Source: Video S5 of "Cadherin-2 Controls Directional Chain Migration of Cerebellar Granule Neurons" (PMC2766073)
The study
The authors film granule cells in the cerebellum of living, anaesthetised zebrafish embryos and test what the adhesion molecule Cadherin-2 does in them. Granule cells arise at the upper rhombic lip (URL); the midbrain-hindbrain boundary (MHB) is the opposite border of the cerebellum.

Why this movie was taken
It is the mutant counterpart of a wild-type recording (Video S4). The embryo is a homozygous parachute (pac) mutant, which lacks functional cadherin-2, injected at the one-cell stage with cadherin-2 mRNA to correct early neural tube defects ("pac-/-R"). The supplied protein is largely gone by 48 h post fertilization, around the onset of granule cell migration. The gata1:GFP transgene labels granule cells. Frames are maximum projections of confocal stacks at high magnification, in one cerebellar lobe. After a title card comes the time-lapse; a second part adds manual tracks of individual cells, and final arrows give each tracked cell's overall displacement. Frame interval, duration and scale are not stated.

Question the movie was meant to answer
How do individual granule cells move through the cerebellum, and in relation to one another, when Cadherin-2 is lacking?

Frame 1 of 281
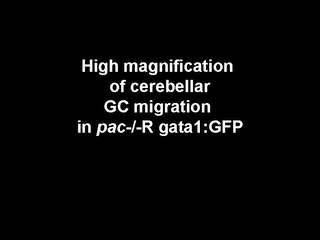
Granule cells are the small excitatory neurons of the cerebellum. Their progenitors lie in the upper rhombic lip, and postmitotic cells leave it by pulling themselves through tissue crowded with neighbours, extending a leading process and then drawing the nucleus and soma forward. In wild-type zebrafish they are known to travel first toward the midbrain-hindbrain boundary and then to settle in defined territories. Cadherin-2 is a calcium-dependent, homophilic adhesion molecule that links to actin through catenins, so it could let a migrating cell grip its neighbours, transmit traction, hold its polarity, or keep chains of cells together.

The experiment separates that late role from an earlier one. Cadherin-2 is also needed to build the neural tube, so injected mRNA carries the pac mutant through that stage, then runs down around the onset of migration. Granule cells should therefore be moving with little Cadherin-2, although some residual protein or lasting architectural defects could still contribute. gata1:GFP will show whether they still move at all, and whether they keep a shared heading and contact with one another.

The opening frame is only a title card naming pac-/-R gata1:GFP, so it shows no cells and the state of the tissue cannot yet be judged.

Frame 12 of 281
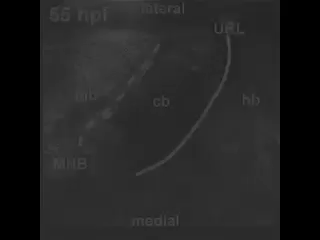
The recording opens at 55 hpf, about seven hours after the rescuing protein is expected to be largely gone. Granule cells leaving the rhombic lip now should therefore be doing so with little Cadherin-2. The cerebellar lobe lies between the upper rhombic lip (solid line), bordering the hindbrain, and the midbrain-hindbrain boundary (dashed line). The short way across the lobe is thus the route toward the boundary, and turning along the boundary would carry cells medially or laterally. Both borders can be traced, which fits the early mRNA having rescued gross brain architecture, although finer defects could remain.

The contrast appears to be that of transmitted light through the tissue, still fading in, and not gata1:GFP. The pale patches along the boundary and in the lateral cerebellum are therefore tissue texture or drawn marks, and no granule cell can be identified yet.

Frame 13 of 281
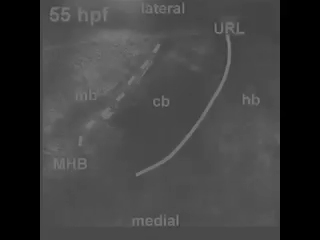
The granule cells cannot be seen yet: the clock still reads 55 hpf, and the overall brightening is the transmitted-light picture fading in, not gata1:GFP switching on. What emerges is the tissue they will move through. The midbrain is grainy and bright, while the cerebellar lobe between the two drawn borders is smoother and darker, as an intact, fairly uniform piece of neural tissue would look.

The pale bodies at the midbrain-hindbrain boundary coincide with the drawn dashes or with the tissue edge, and the faint patches in the lateral cerebellum could be any refractile cells. They say nothing about where granule cells are, or whether any crossed the lobe before filming.

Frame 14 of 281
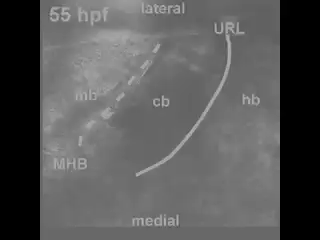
Nothing in the tissue has visibly changed at 55 hpf: the cerebellar lobe, the midbrain and the drawn labels brighten together as the transmitted-light picture fades in. With gata1:GFP not shown, the smooth, dark centre of the lobe does not mean that it lacks granule cells, and the pale marks along the boundary and in the lateral cerebellum cannot be read as cells, cell shapes or chains.

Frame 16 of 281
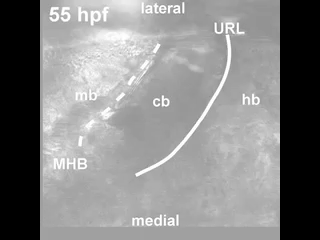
The cerebellar tissue is unchanged at 55 hpf, but the transmitted-light view is now bright enough to judge its state. The lobe is continuous and smooth, without gaps or rounded, dying cells, so the early mRNA appears to have rescued its gross form. Fine parallel lines along the lateral midbrain-hindbrain boundary fit a fold or edge where midbrain and cerebellum meet.

A few pale, elongated patches lie in an oblique row in the lateral cerebellum, and an irregular bright mark on the boundary is part of the drawn line. Transmitted light cannot tell granule cells from their neighbours, so where the labelled cells are, and whether they touch, must wait for gata1:GFP.

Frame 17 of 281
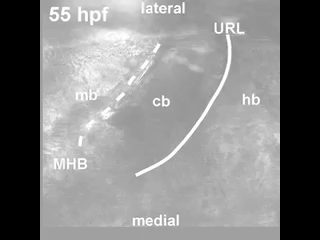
The cerebellar tissue did not visibly change: the clock still reads 55 hpf, and the lobe, the boundary fold and the pale patches in the lateral cerebellum keep their shapes and spacing. The fade-in of the transmitted-light view is complete, so this is the starting tissue: a grossly intact lobe between the rhombic lip and the midbrain-hindbrain boundary. The granule cells' own arrangement, on which any reading of migration depends, is not shown in it.

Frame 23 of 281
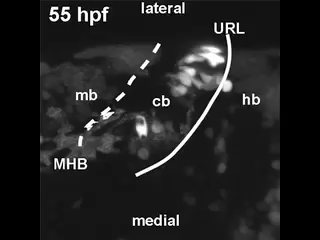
The granule cells come into view without having been shown moving: the clock still reads 55 hpf, and the sudden change is a switch from the transmitted-light view of the tissue to gata1:GFP fluorescence.

The starting population is a tight group of labelled cells in the lateral lobe beside the rhombic lip, with one rounded cell at the lip line itself. Several are elongated, so cells with little Cadherin-2 can still take on elongated shapes, and they remain crowded together, though projection cannot prove contact. Few have reached the lateral boundary. More medially, one bright cell has a thin strand arching from it toward the midbrain-hindbrain boundary, perhaps a leading process, although it merges with a dim meshwork that may be flat overlying cells; dimmer rounded cells lie beside it. The weak midbrain and hindbrain cells probably reflect other transgene expression, not stray granule cells.

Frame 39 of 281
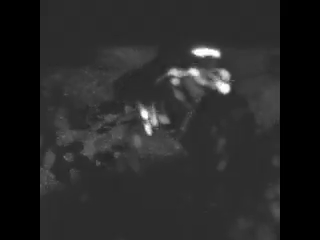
The granule cells are now moving and changing shape, so with little Cadherin-2 they can still reorganise and put out protrusions. Dimmer hindbrain cells barely shift, so whole-embryo drift cannot explain it, although focus may have changed. If the 20 hours are evenly spaced, each frame is about 12 minutes, and the opening still recurs roughly 50 minutes into the sequence.

In the lateral lobe the crowded group loosens. A single elongated cell now lies apart at the lateral edge, while others form an irregular row running from the lip. At the lip an elongated cell rounds up, and later two rounded cells lie there; it may have divided, but this is not shown directly. The frontmost cell of the row puts out a fine process, first toward the midbrain-hindbrain boundary and then obliquely medially, while its soma has hardly advanced. Process first and soma later is the order expected of a migrating neuron; whether this soma will follow is not yet shown.

More medially, the bright cell extends two short branches laterally, then two bright bodies appear in tandem beside slimmer neighbours. A division, an arriving cell or cells separating in depth could each explain this. The arching strand is no longer distinct, so its reading as a leading process remains unproven.

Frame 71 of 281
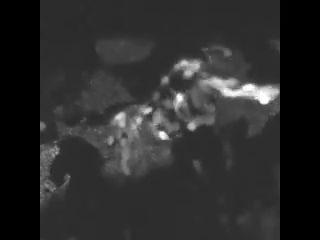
The granule cells are now clearly motile, and more are detectable, so low Cadherin-2 has not simply frozen them; what looks weak is a common heading. The frontmost cell of the lateral row follows its process: the soma stretches into it, leaves the row and joins the medial group, roughly five cell widths in about three hours. It thus has working traction, but it travels medially along the midbrain-hindbrain boundary, with little gain toward it. Medial cells meanwhile extend short parallel processes laterally, and for a moment row and medial group form a nearly continuous chain, which soon breaks.

Rounded cells near the lip stretch the other way, away from the boundary, into a beaded strand that passes the lip line drawn at 55 hpf and runs out of view. Its clumps separate partway through and then close up again, so cells can still bunch together, perhaps through residual protein or other adhesion molecules.

Across the middle of the lobe, newly visible cells point in different directions, and the medial tandem pair fans out and changes neighbours. Tissue reshaping and projection contribute, but opposite headings among neighbours while hindbrain cells shift much less favour active, poorly aligned movement.

The isolated lateral cell vanishes early; it may have left the imaged depth or been a gata1-positive blood cell, so it should not count as a migrant.

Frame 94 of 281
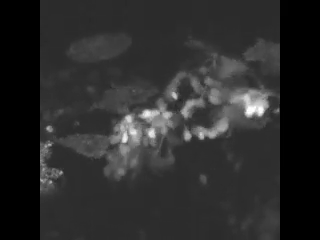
The granule cells keep moving and swapping neighbours, but their headings differ, and some go back toward the lip. The beaded strand did not become a lasting migratory stream: it shortens into a broad clump, and two rounded cells bulge side by side from one flank. A small bright cell separates from its anterior end, moves laterally away from the group and is then lost, by dimming or leaving the imaged depth.

Another cell runs from the medial group toward the rhombic lip within about an hour and rounds up. Its soma then nearly stalls while a fine process points back toward the central cluster. A process can therefore form without sustained soma movement, perhaps because grip or polarity is unstable. A second cell leaves the central cluster, also heads back toward the lip and merges with a row of cells there. The cells thus still associate, possibly through residual Cadherin-2 or other adhesion molecules. Medially, elongated profiles give way to a crowded group of mostly rounded cells.

Isolated dim cells behind the lip shift the same way as the first returning cell, roughly a quarter as far, and hardly move during the second cell's return, so tissue deformation explains only part of this. Without the wild-type recording alongside, weak coordination cannot yet be assigned to Cadherin-2 loss.

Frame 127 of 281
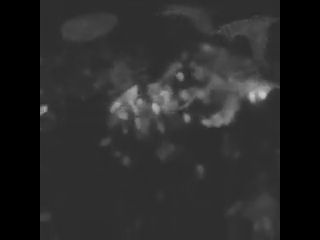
The granule cells now change shape and neighbours more than they advance. Several cells in the medial group, mostly rounded before, stretch into tapered, roughly parallel profiles. Cells with little Cadherin-2 can therefore elongate along a shared local axis, yet no organised stream forms. As this group compacts, its dim fringe breaks up and a few small cells are left apart; they may have lost contact, or brighter neighbours may simply have moved out of the same depth.

A fine process beside the central cluster persists briefly and then disappears, whereas a nearby bright cell stays rounded with little net gain on its neighbours. Nearer the rhombic lip, the beaded row closes into a thick crescent that lasts. Residual protein or other adhesion molecules could hold it together.

Most cells shift the same way, laterally and slightly toward the midbrain, but so do large, flat, probably superficial cells and, less strongly, isolated dim cells, so much of that common movement is probably passive drift or tissue deformation and not coordinated migration.

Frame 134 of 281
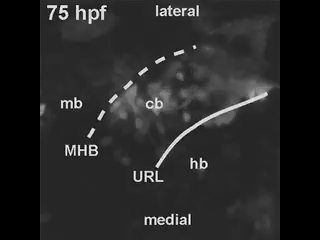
The granule cells did not visibly move here: the filming has ended at 75 hpf, and the dimming is the picture fading, not loss of gata1:GFP. The redrawn borders show where about 20 hours with little Cadherin-2 have left them. Labelled cells spread across the lateral and middle lobe, and the medial group abuts the midbrain-hindbrain boundary. Some granule cells can therefore occupy boundary territory in this mutant, although early arrival, residual protein or tissue drift could have contributed. No bright granule cells clearly extend beyond the boundary, and the medial lobe holds only a few dim cells.

The thick crescent and the bright lateral pair lie at the rhombic lip, with part of the crescent on its hindbrain side. The crescent is therefore a lip-side cluster and not a stream on its way to the boundary. At least one of its cells came back from the central cluster; others may never have left. A final position cannot reveal the path taken, so directional persistence must be judged from the individual tracks.

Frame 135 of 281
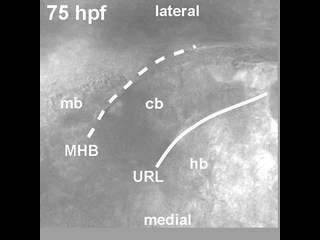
The granule cells themselves have not changed: the clock stays at 75 hpf, and the view switches from gata1:GFP to transmitted light, so the cells vanish only because their label is no longer shown. What this adds is the state of the tissue they moved through. After about 20 hours with little Cadherin-2, the cerebellar lobe is still a continuous, fairly smooth territory. A fold-like edge marks its lateral border with the midbrain, and coarser, brighter tissue lies beyond the rhombic lip. Gross breakdown of the lobe therefore probably does not explain the cells' varied headings, although this view cannot reveal weakened contacts between cells.

The lip line follows a gradual change in texture and not a sharp edge, and the blank medial strip suggests the image was shifted for alignment. My placing of part of the crescent on the hindbrain side is therefore uncertain; it may still lie within the lip.

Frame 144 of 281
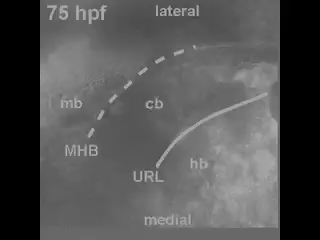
The cerebellar tissue did not visibly change: the clock stays at 75 hpf, and the lobe, the fold-like lateral edge and the coarser hindbrain keep their positions and outlines as the closing transmitted-light view fades out. The hindbrain's sudden smoothness is a compression effect of the fade, so it should not be read as tissue loosening or cells dying.

The untracked recording therefore leaves the main question open. Granule cells with little Cadherin-2 moved, elongated and formed processes, but whether each held a heading cannot be settled from their changing clusters. Tracks of individual cells could separate cells that rarely move from cells that move actively but keep turning, which would point to different faults, probably in traction or in polarity. Neighbours that share one path could be migrating together or merely carried by the deforming tissue, so the tracks will still need to be judged against that drift.

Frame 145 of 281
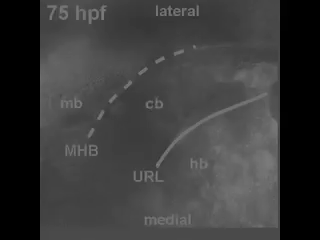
The cerebellum did not visibly change: the clock stays at 75 hpf, and tissue and drawn labels darken together as the closing transmitted-light view fades out. The lobe, the rhombic lip border and the coarser hindbrain tissue keep their outlines, so the darkening says nothing about tissue health, and with gata1:GFP not shown it says nothing about the granule cells either.

The evidence therefore stands where the untracked recording left it. Granule cells with little Cadherin-2 can move, elongate and extend processes within a lobe that remains grossly intact, but whether any one cell keeps its heading, or travels with its neighbours, is still unresolved.

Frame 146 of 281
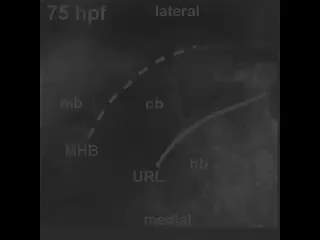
The cerebellum did not visibly change: the clock stays at 75 hpf, and the lobe, the rhombic lip border and the hindbrain keep their positions as the closing transmitted-light view fades almost to black. Tissue and drawn labels dim together, so the lost hindbrain texture reflects the fade and not a change in its cells. With gata1:GFP not shown, nothing new can be learned about the granule cells, and how steadily each one holds its heading with little Cadherin-2 remains a question for the individual tracks.

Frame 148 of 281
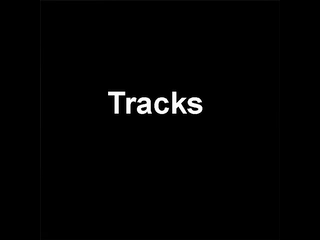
No granule cells or tissue are shown here: the untracked recording has given way to a title card, "Tracks", so the system's state is unchanged as far as we can tell.

The second part should follow individual granule cells, probably through the same 55 to 75 hpf period. For each cell, comparing the winding path with its net displacement will matter most. A long path with little net gain would mean the motor machinery works with little Cadherin-2 but heading is not held, whereas a short path would point to weak traction or a cell that never left the lip. Two limits apply. Manual tracks follow the cells someone could keep in sight, so cells that dim or change depth are probably under-represented, and flattened projections hide movement in depth.

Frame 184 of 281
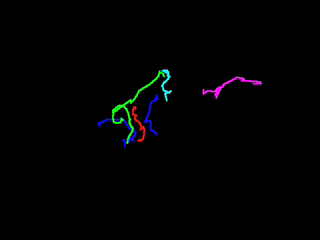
Granule cells with little Cadherin-2 prove able to move far, but they hold their headings poorly and share them little. The tracks match labelled cells of the recording, so this stretch replays roughly its first five hours and headings can be read against its borders. Three cells starting almost side by side in the medial group soon part: one wavers near its start, then veers anteriorly; another runs out laterally, bends over toward the midbrain-hindbrain boundary and turns back medially; the third zigzags laterally over a shorter path. In the lateral group, one cell advances laterally with reversals and then lingers, while another appears beside its path and makes a long run medially along the boundary; it is the cell that left the row to join the medial group. Two others near the lip jitter and double back before surging away from the boundary.

These sustained runs make a general loss of traction unlikely. Cells travelling in opposing directions at the same time cannot all be carried by uniform drift, and dim hindbrain cells hardly move in these hours. Probably the leading side is not stably maintained, perhaps because weakened neighbour contacts no longer orient it. Facial motor neurons with blocked Cadherin-2 likewise stay motile but migrate randomly (PMC5055392). One track vanishes late; tracking may simply have stopped.

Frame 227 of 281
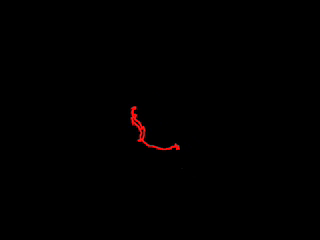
Granule cells with little Cadherin-2 now reverse outright, so the motor machinery keeps working while the front of the cell appears to switch ends. The cell I described as zigzagging over a short path turns at its lateral far point, retraces nearly the same route past its start, then runs quickly toward the rhombic lip and ends in small jitters; in the recording it is the bright cell that ran lip-ward from the medial group. A neighbour first moves laterally and dithers, then travels medially and back toward the lip, ending in the row of cells there, so its long path gains nothing toward the midbrain-hindbrain boundary. A third cell hooks back after its anterior run, whereas the one beyond the lateral lip extends its run away from the boundary, so persistence is not lost in every cell.

Retracing suggests that polarity flips, perhaps because weakened contacts no longer stabilise one leading process. The two lip-ward runs partly follow tissue drift: isolated dim cells behind the lip shift the same way over part of this period, but only about a quarter as far as the first cell during its run. Tracks drop out one by one, probably because tracking ended; this is not evidence of cell death.

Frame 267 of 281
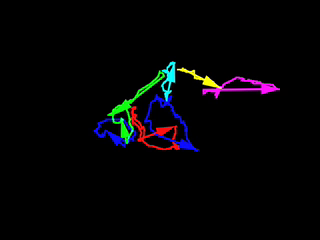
Granule cells with little Cadherin-2 gain net distance, but neither spend their movement efficiently nor share a destination. The last tracked cell makes one more turn: I said it ended in jitters, but that was a pause, after which it moves fairly straight and laterally, roughly along its first outward heading but from a position nearer the rhombic lip. Isolated dim cells shift the same way about half as far at this time, so this late leg is probably partly passive. Its net arrow covers only about a quarter to a third of its path. A neighbour that looped out and back is similarly inefficient.

The arrows of three cells that started almost side by side point in different directions, one toward the midbrain-hindbrain boundary, one mainly laterally and one back toward the lip, so shared surroundings did not impose a shared heading. Motility thus seems preserved, while stable polarity and coordination are weak, perhaps because Cadherin-2 contacts normally anchor the front of the cell and align neighbours. Two cells near the lateral lip move more directly and broadly the same way, but away from the boundary; hindbrain cells hardly moved while they did so, so general drift is an unlikely cause. Few tracks limit attribution to Cadherin-2 loss.

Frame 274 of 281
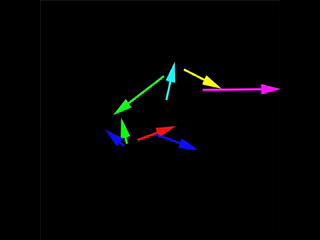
The granule cells themselves do nothing new here. The winding paths are removed, so only net displacement remains, and it shows headings that are poorly shared but not random. Of the eight arrows, four, all on the rhombic lip side of the tracked group, fall within a fan of about 50 degrees, and all four point away from the midbrain-hindbrain boundary. Of the others, two gain ground toward the boundary, one runs mainly laterally with a small gain, and one runs medially almost along it. I noted only two cells going broadly the same way, so I understated this partial agreement; persistent migration, contacts at the lip or regional tissue drift could produce it.

The arrows also hide how inefficient some cells were. The cell that looped out and back keeps only a short displacement; the longer arrow nearby belongs to a second cell, which ran medially from the lateral group. Low Cadherin-2 therefore seems to leave the motor machinery working while polarity and coordination falter. In the wild-type counterpart recording all six arrows lie within about 20 degrees of one another, anterolaterally toward the boundary, so both the common heading and its guidance toward the boundary are weak here, at least in these eight cells.

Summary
Granule cells leave the rhombic lip by extending a leading process and pulling the soma forward through crowded tissue; Cadherin-2 could provide grip, polarity or cohesion with neighbours. At 55 hpf, with little Cadherin-2 expected, labelled cells were crowded beside the lateral lip and some were already elongated. Over the next 20 hours they moved, put out processes, rounded up again and exchanged neighbours. One cell followed its process out of the lateral row and ran medially along the midbrain-hindbrain boundary to the medial group, while others stretched away from the boundary into a strand that later shortened into a clump. Two cells returned from the medial and central lobe toward the lip, one of them into a row that became a lasting crescent. By 75 hpf cells spread across the lateral and middle lobe, and one group abutted the boundary. The lobe stayed grossly intact. Individual tracks showed sustained runs, pauses, loops and reversals, and cells starting side by side ended with different headings. Migration therefore continued, but direction was unsteady and poorly shared, although reshaping tissue supplied some of the later displacement.

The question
The movie answers this largely for direction. With little Cadherin-2, granule cells remain motile, but many wander, double back and part from their neighbours (tracks, frames 184–267). One cell retraced almost its whole route (227) and gained only a quarter to a third of its path length (267). Of eight final arrows, four point away from the midbrain-hindbrain boundary within a fan of about 50 degrees, and the rest diverge (274). In the wild-type recording (Video S4) all six arrows lie within about 20 degrees, toward the boundary and laterally. The untracked frames show changing clusters and no lasting stream toward the boundary (39–127). Probably polarity and coordination fail more than motility, as in facial motor neurons with blocked Cadherin-2 (PMC5055392). One embryo per genotype, eight hand-picked cells that were mostly tracked for only part of the 20 hours, and uncorrected tissue movement limit the size of the effect. Mutant cells transplanted into wild-type hosts also diverge (Video S8), which favours a cause within the cells over damaged surroundings.

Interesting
1. Some cells reverse along nearly the same route (227). The leading end may switch, perhaps because neighbour contacts no longer stabilise it. The reversal is fairly certain, since the bright cell can be followed in the recording; the mechanism is a guess. Cadherin-2 is reported to shift toward the front of migrating granule cells, where it may help reposition the centrosome (PMC10368569). Centrosome and membrane markers in sparsely labelled mutant and wild-type cells would test whether polarity flips.

2. Labelled cells form a lasting crescent near the lip (127). At least one came back from the central cluster (85–96); others may never have left. Residual Cadherin-2 or other adhesion molecules may hold them together. I am moderately sure they cluster, but projection cannot prove contact. Cadherin-2 staining, membrane labelling in three dimensions and photoconversion of lip cells would separate these.

3. Tissue drift matters late but not early. Dim hindbrain cells hardly moved while the longest early runs took place (29–60), so those runs were probably active. Later, isolated dim cells shifted about a quarter as far as the cell that ran back to the lip, and about half as far as in its final leg. The drawn lip also turns between 55 and 75 hpf (17, 146), so the lobe reshapes. I am fairly sure of the early result and moderately sure of the late one, because only a few reference cells could be followed. Tracking all nuclei and subtracting local tissue motion would test it.

